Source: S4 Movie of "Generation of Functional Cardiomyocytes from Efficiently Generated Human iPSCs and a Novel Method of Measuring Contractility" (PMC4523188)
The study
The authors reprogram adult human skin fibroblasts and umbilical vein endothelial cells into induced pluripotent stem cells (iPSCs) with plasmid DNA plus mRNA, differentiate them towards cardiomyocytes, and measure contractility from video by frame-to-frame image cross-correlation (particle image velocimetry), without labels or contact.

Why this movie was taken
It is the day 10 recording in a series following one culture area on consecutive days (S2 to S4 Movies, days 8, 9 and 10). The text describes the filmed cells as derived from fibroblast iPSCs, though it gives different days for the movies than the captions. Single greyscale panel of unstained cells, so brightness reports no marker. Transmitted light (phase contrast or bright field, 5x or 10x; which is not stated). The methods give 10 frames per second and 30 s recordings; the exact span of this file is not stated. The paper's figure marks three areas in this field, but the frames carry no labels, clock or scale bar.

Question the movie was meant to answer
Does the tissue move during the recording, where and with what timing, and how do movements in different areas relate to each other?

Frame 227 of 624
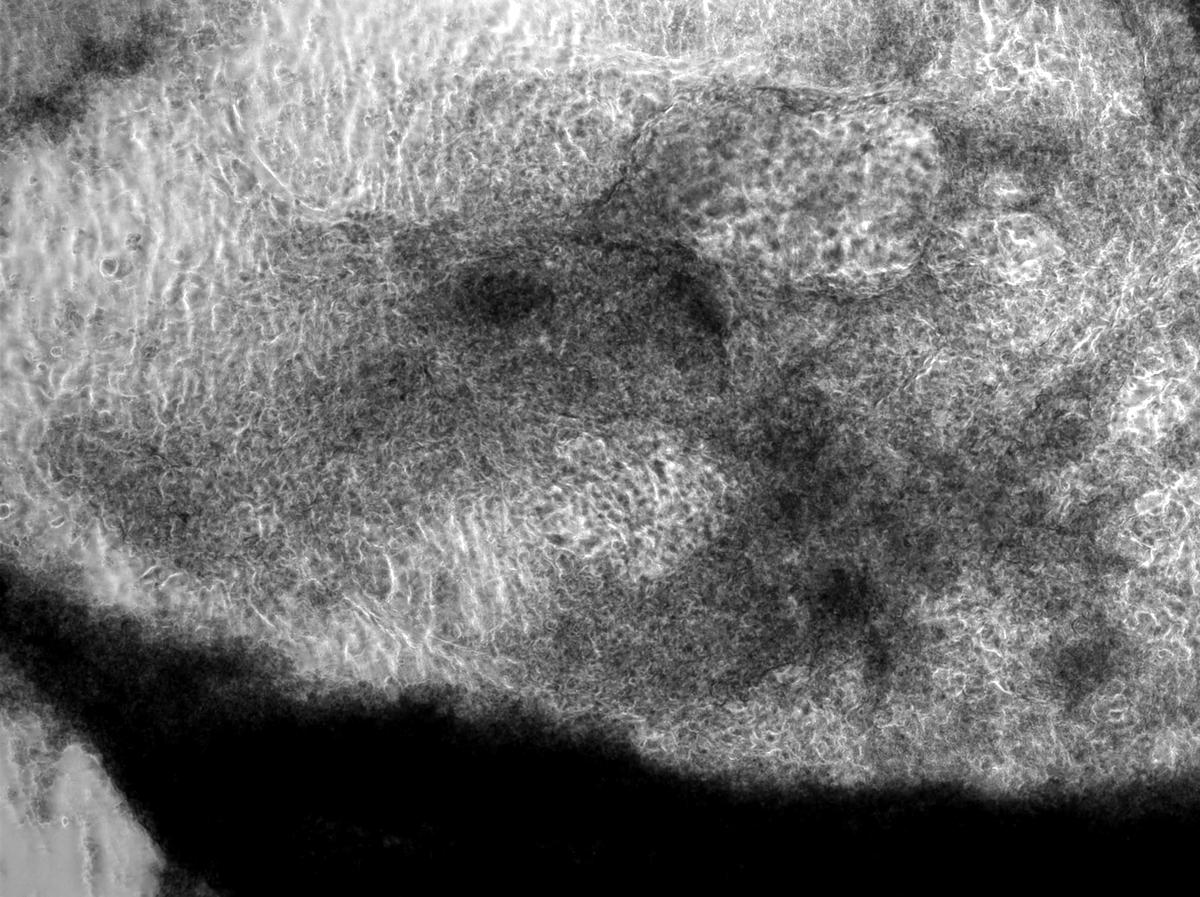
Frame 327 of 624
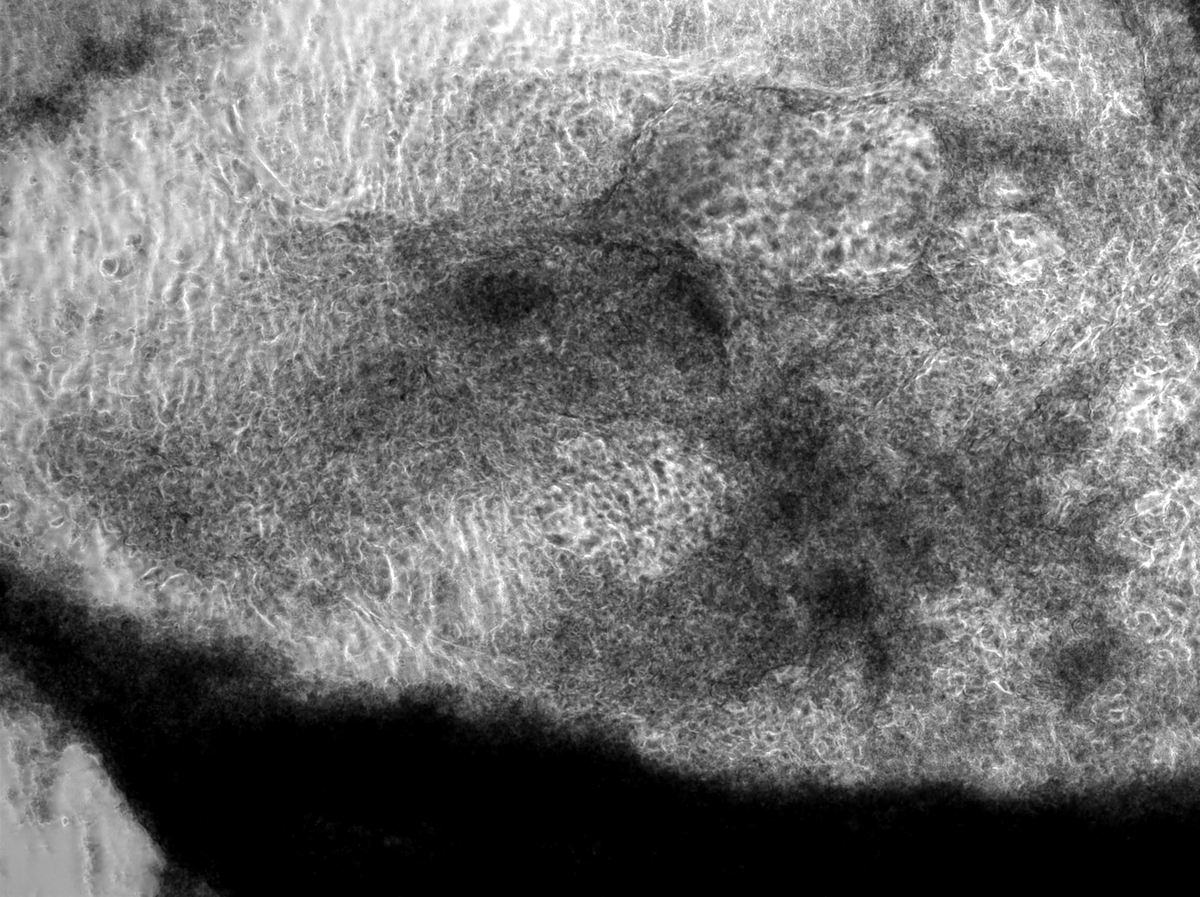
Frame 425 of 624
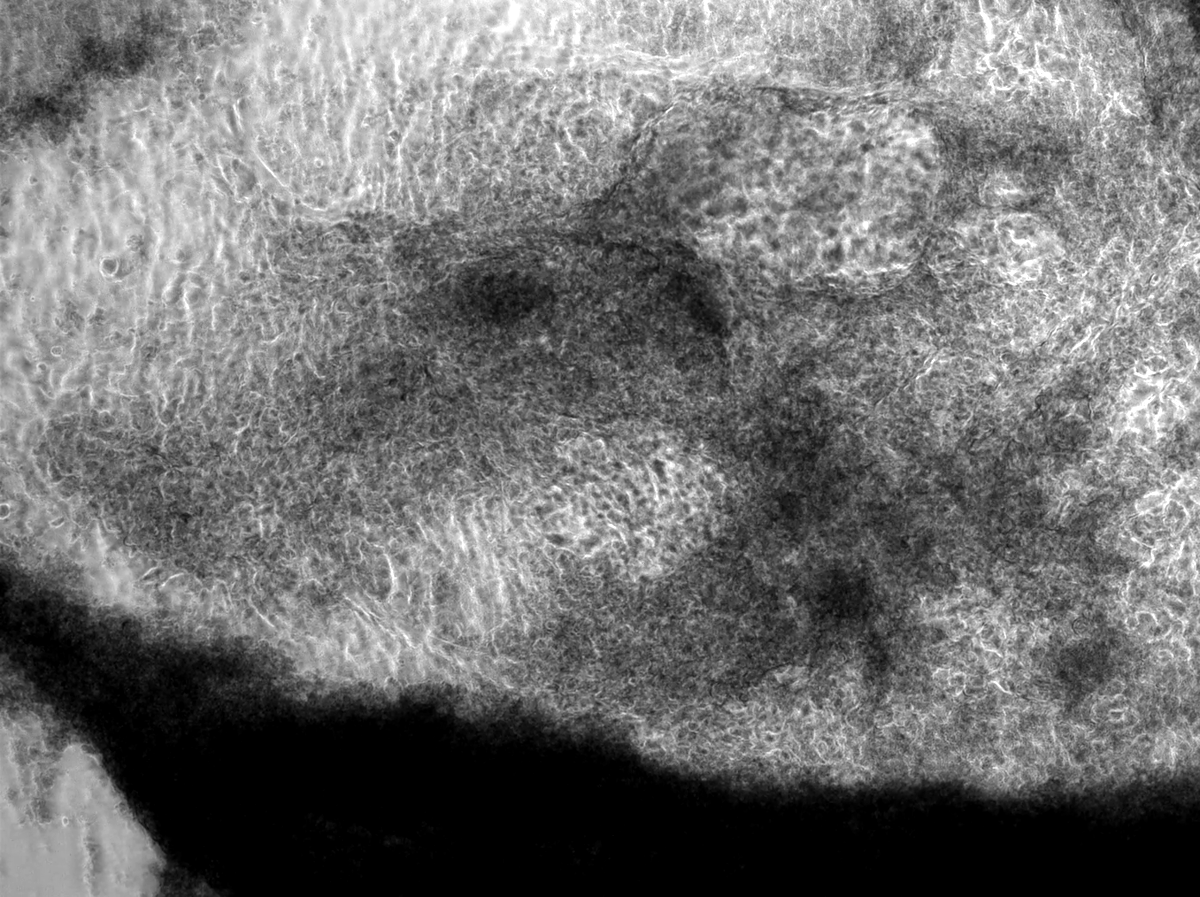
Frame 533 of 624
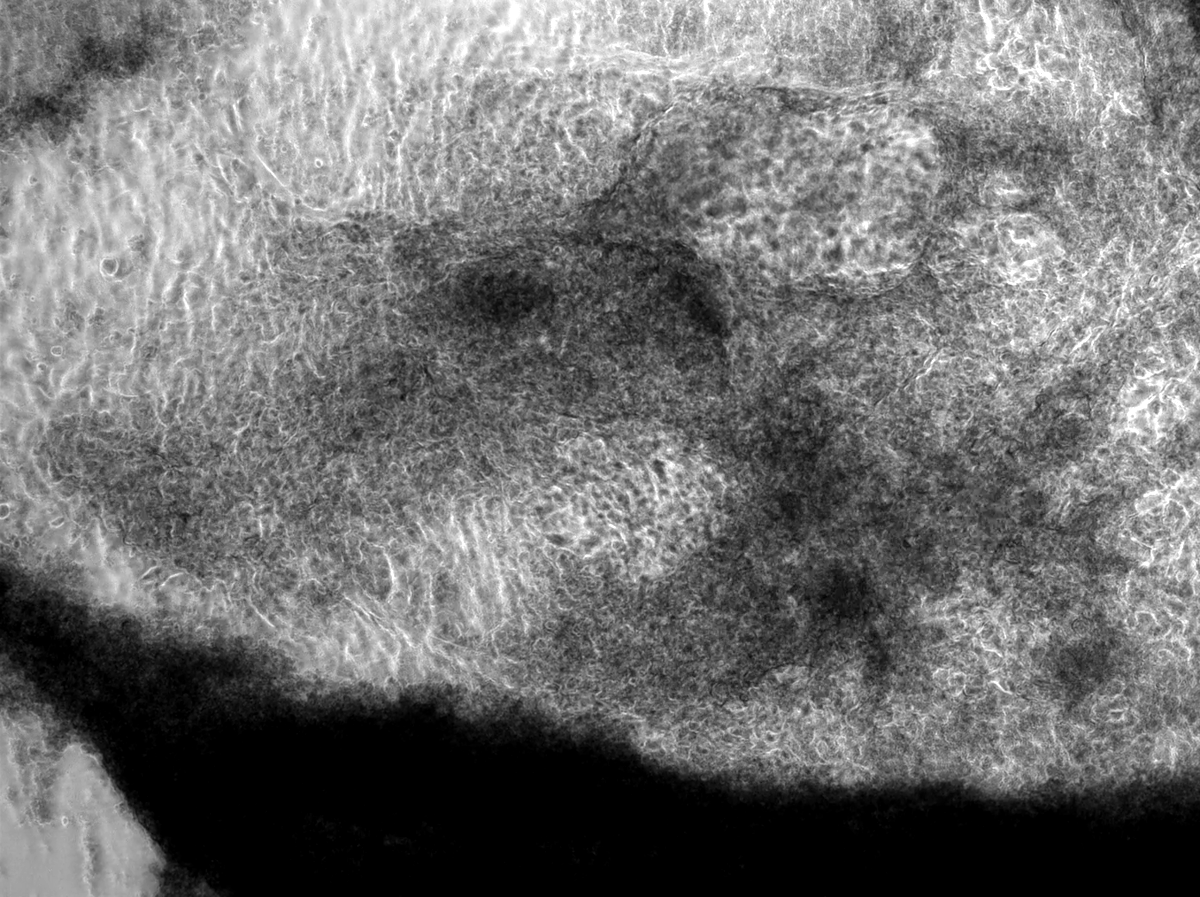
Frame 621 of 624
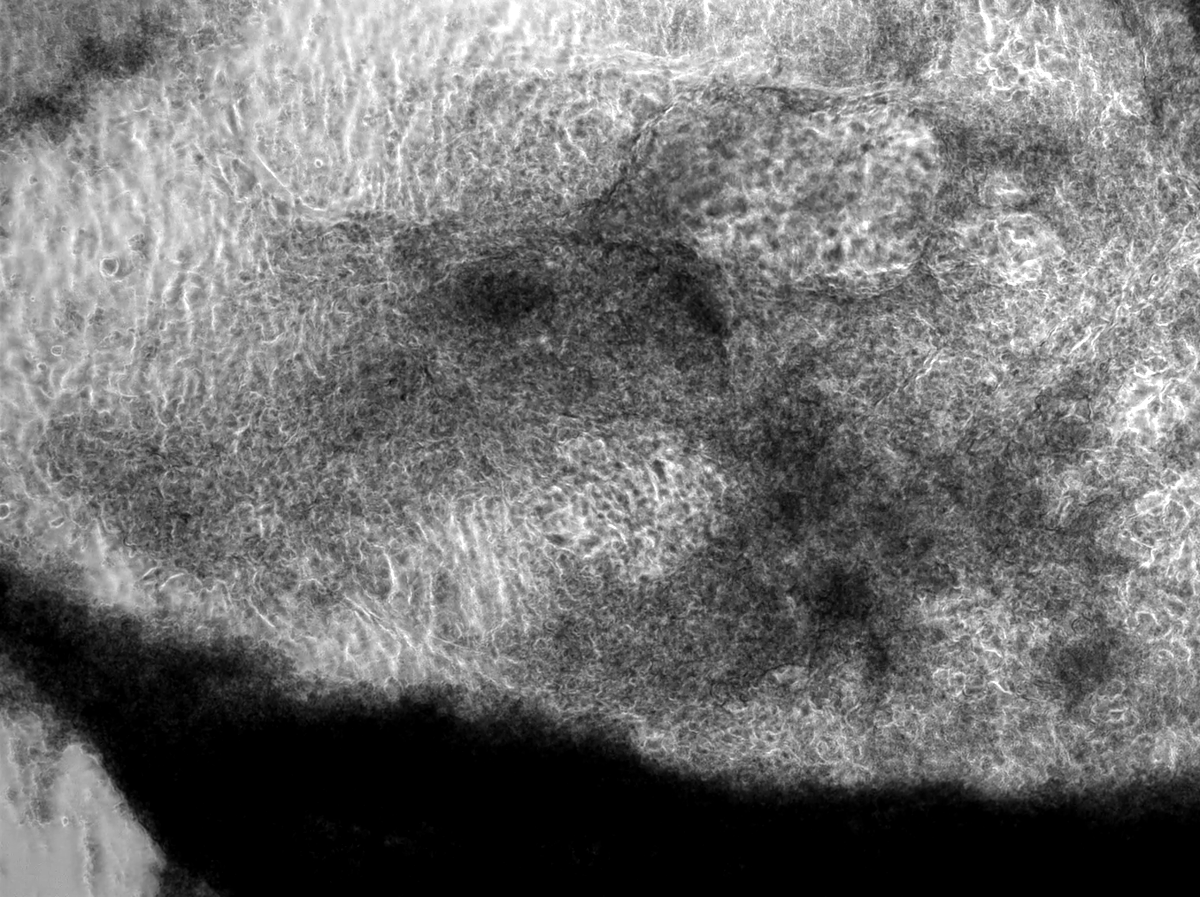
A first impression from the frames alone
The return swing fades while the first pull is held longer. In most beats the spot is pulled toward the lower island, then carried past rest almost as far the other way (notes 3, 8 and 9; swung-out positions in frames 11 and 54). Over the last several beats the swing falls to about a quarter to a third of the first pull, and the first pull lasts longer. The margin patch and the region between the islands beat as before. Local mechanical output therefore changes with no change in the shared rhythm. Candidate causes are a weaker or dropped-out second group, a change in relative activation time so that the two pulls cancel, or a longer contraction of the first group. A beat rate or whole-field average would hide this change.

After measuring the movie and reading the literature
One heart-cell patch holds its squeeze longer
In the last eight seconds or so of a one-minute film of beating human heart cells, one patch kept the common rhythm but held each contraction longer, and the tissue beside it almost stopped swinging back towards its neighbour.

What could not be tested comes first: the cellular cause (no voltage, calcium or force), whether the change reverses (the file ends during it), and how often it happens (one event, one culture).

The tissue beats as several contractile centres with a shared rhythm. In an ordinary beat a focus beside the lower island contracts first and draws the dark spot inwards; the band on the other side then holds its contraction after the focus has let go, and carries the spot outwards past rest. The spot shows which centre is winning.

The reader's observation is right. The outward swing was at least 0.87 of the inward pull in all 34 baseline beats, then 0.69, 0.47, 0.36 and 0.20 in the last four, while the inward pull stayed at 4.3-4.9 px. A slower decline came before. Missed peaks were the obvious danger at seven samples per beat, but late beats compared only with early beats sampled at the same phase were longer in 20 of 20 comparisons at the focus.

Of the reader's three causes, a longer first contraction is best supported. In the last five beats the focus core and the adjacent centre are longer than every one of 34 earlier beats, 5 of 5 each. Over the field, 43 of 250 active points lengthen, all around the focus, and none do so in any of five earlier control blocks. Peak shortening at the core is unchanged. The far band, margin and between-island patch are lengthened in 0 of 5. Onset lags stay within their earlier range.

Some measurements go against a single cause. The near part of the band loses 7-26% of its shortening, through passive stretch or real weakening. The core's resting shortening rises, but only to a size that other patches had reached early in the film, so incomplete relaxation is no more than suggested.

Day 8 of the same culture shows local lengthening too: 4 of 4 neighbouring patches lengthened, and were short after the one gap in beating, but only 1 of 4 clearly lengthened again. Day 9 is mixed. Correlations with interval or residual shortening are mostly absent, so calcium loading is a guess.

The source paper plots the event without discussing it: in Fig 7D6 the red curve loses its shoulder and its baseline climbs after about 52 s. The text stresses synchrony and maturation. Centre-resolved convergence analysis (PMC5583397) and mechanical competition between regions (PMC9299844) are known. What remains new, in the passages and searches made, is one synchronised centre lengthening its contraction within seconds at constant rate: a credible single case of a known kind.

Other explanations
1. Sampling alias: under 0.03. Phase-matched comparisons 20 of 20 longer; phase-corrected residual -5 px.
2. Drift, focus, tracking or display artefact: under 0.03. Static regions stable, change local; 0 of 5 control blocks show it.
3. Second group dropped out: about 0.02. It contracts in all of the last beats; far band area 0.96-0.99.
4. Second group weakened: 0.12 as main cause, likely a contributor. Its near part loses 7-26% of area, its far part 1-4%. It does not account for the longer convergence at the focus.
5. Changed activation lag: 0.03 as main cause. Core-to-band onset lag in the last five beats is 0.98-1.22 kept samples, within the earlier range 0.40-1.32; adjacent centre to band 0.72-0.84 within 0.46-0.95. It lies toward the upper side for the core, so a small added delay is not excluded.
6. Slow mechanical change of the focus (detachment, stiffness, creep) altering how the same force appears as shortening: 0.1, not excluded. The unchanged peak with a longer plateau is not its simplest prediction.

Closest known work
Nearest: PMC5583397 (opened, passages read). Convergence analysis of iPSC-cardiomyocyte videos separates active centres from passively moved tissue and shows early centres with changing frequencies that later synchronise. Same measure and culture type. Left as new relative to the passages read: one synchronised centre lengthening its contraction over a few beats at constant interval, with the effect on tissue between centres.
PMC9299844 (opened, passages read): multiphasic motion in hiPSC-CM monolayers on rigid surfaces from mechanically competing heterogeneous regions despite identical action potentials. Same mechanical principle; a standing spatial property, not a change within a recording.
PMC7511828 (opened, passages read): contraction and relaxation waves start at different sites; relaxation has fast and slow phases tied tentatively to calcium removal. No spontaneous local prolongation in the passages read.
PMC4523188 (source, read in part): plots the trace without comment.

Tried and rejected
Sampling-phase alias; stage drift, focus and brightness; loss of the far band; activation delay as sufficient cause. Beats 23-25 (frames 315-347) looked like a jolt, but static regions did not shift: an early beat led from the left, with order reversed for a few beats; left out of the baseline.
Tests that did not support a beat-loading account: on day 8 width against preceding interval was not significant in 3 of 3 right-hand patches tested (it was at the margin, rho -0.45, p 0.013), and width against residual shortening was significant in only 1 of 3 (rho 0.61 p 0.009; 0.43 p 0.056; 0.15 p 0.54). On day 9 width against residual shortening was significant in 1 of 3 (rho 0.44 p 0.033). On day 10 the interval was steady, so rate does not explain the change. I therefore dropped my earlier phrase 'self-progressing' and the claim of established incomplete relaxation.

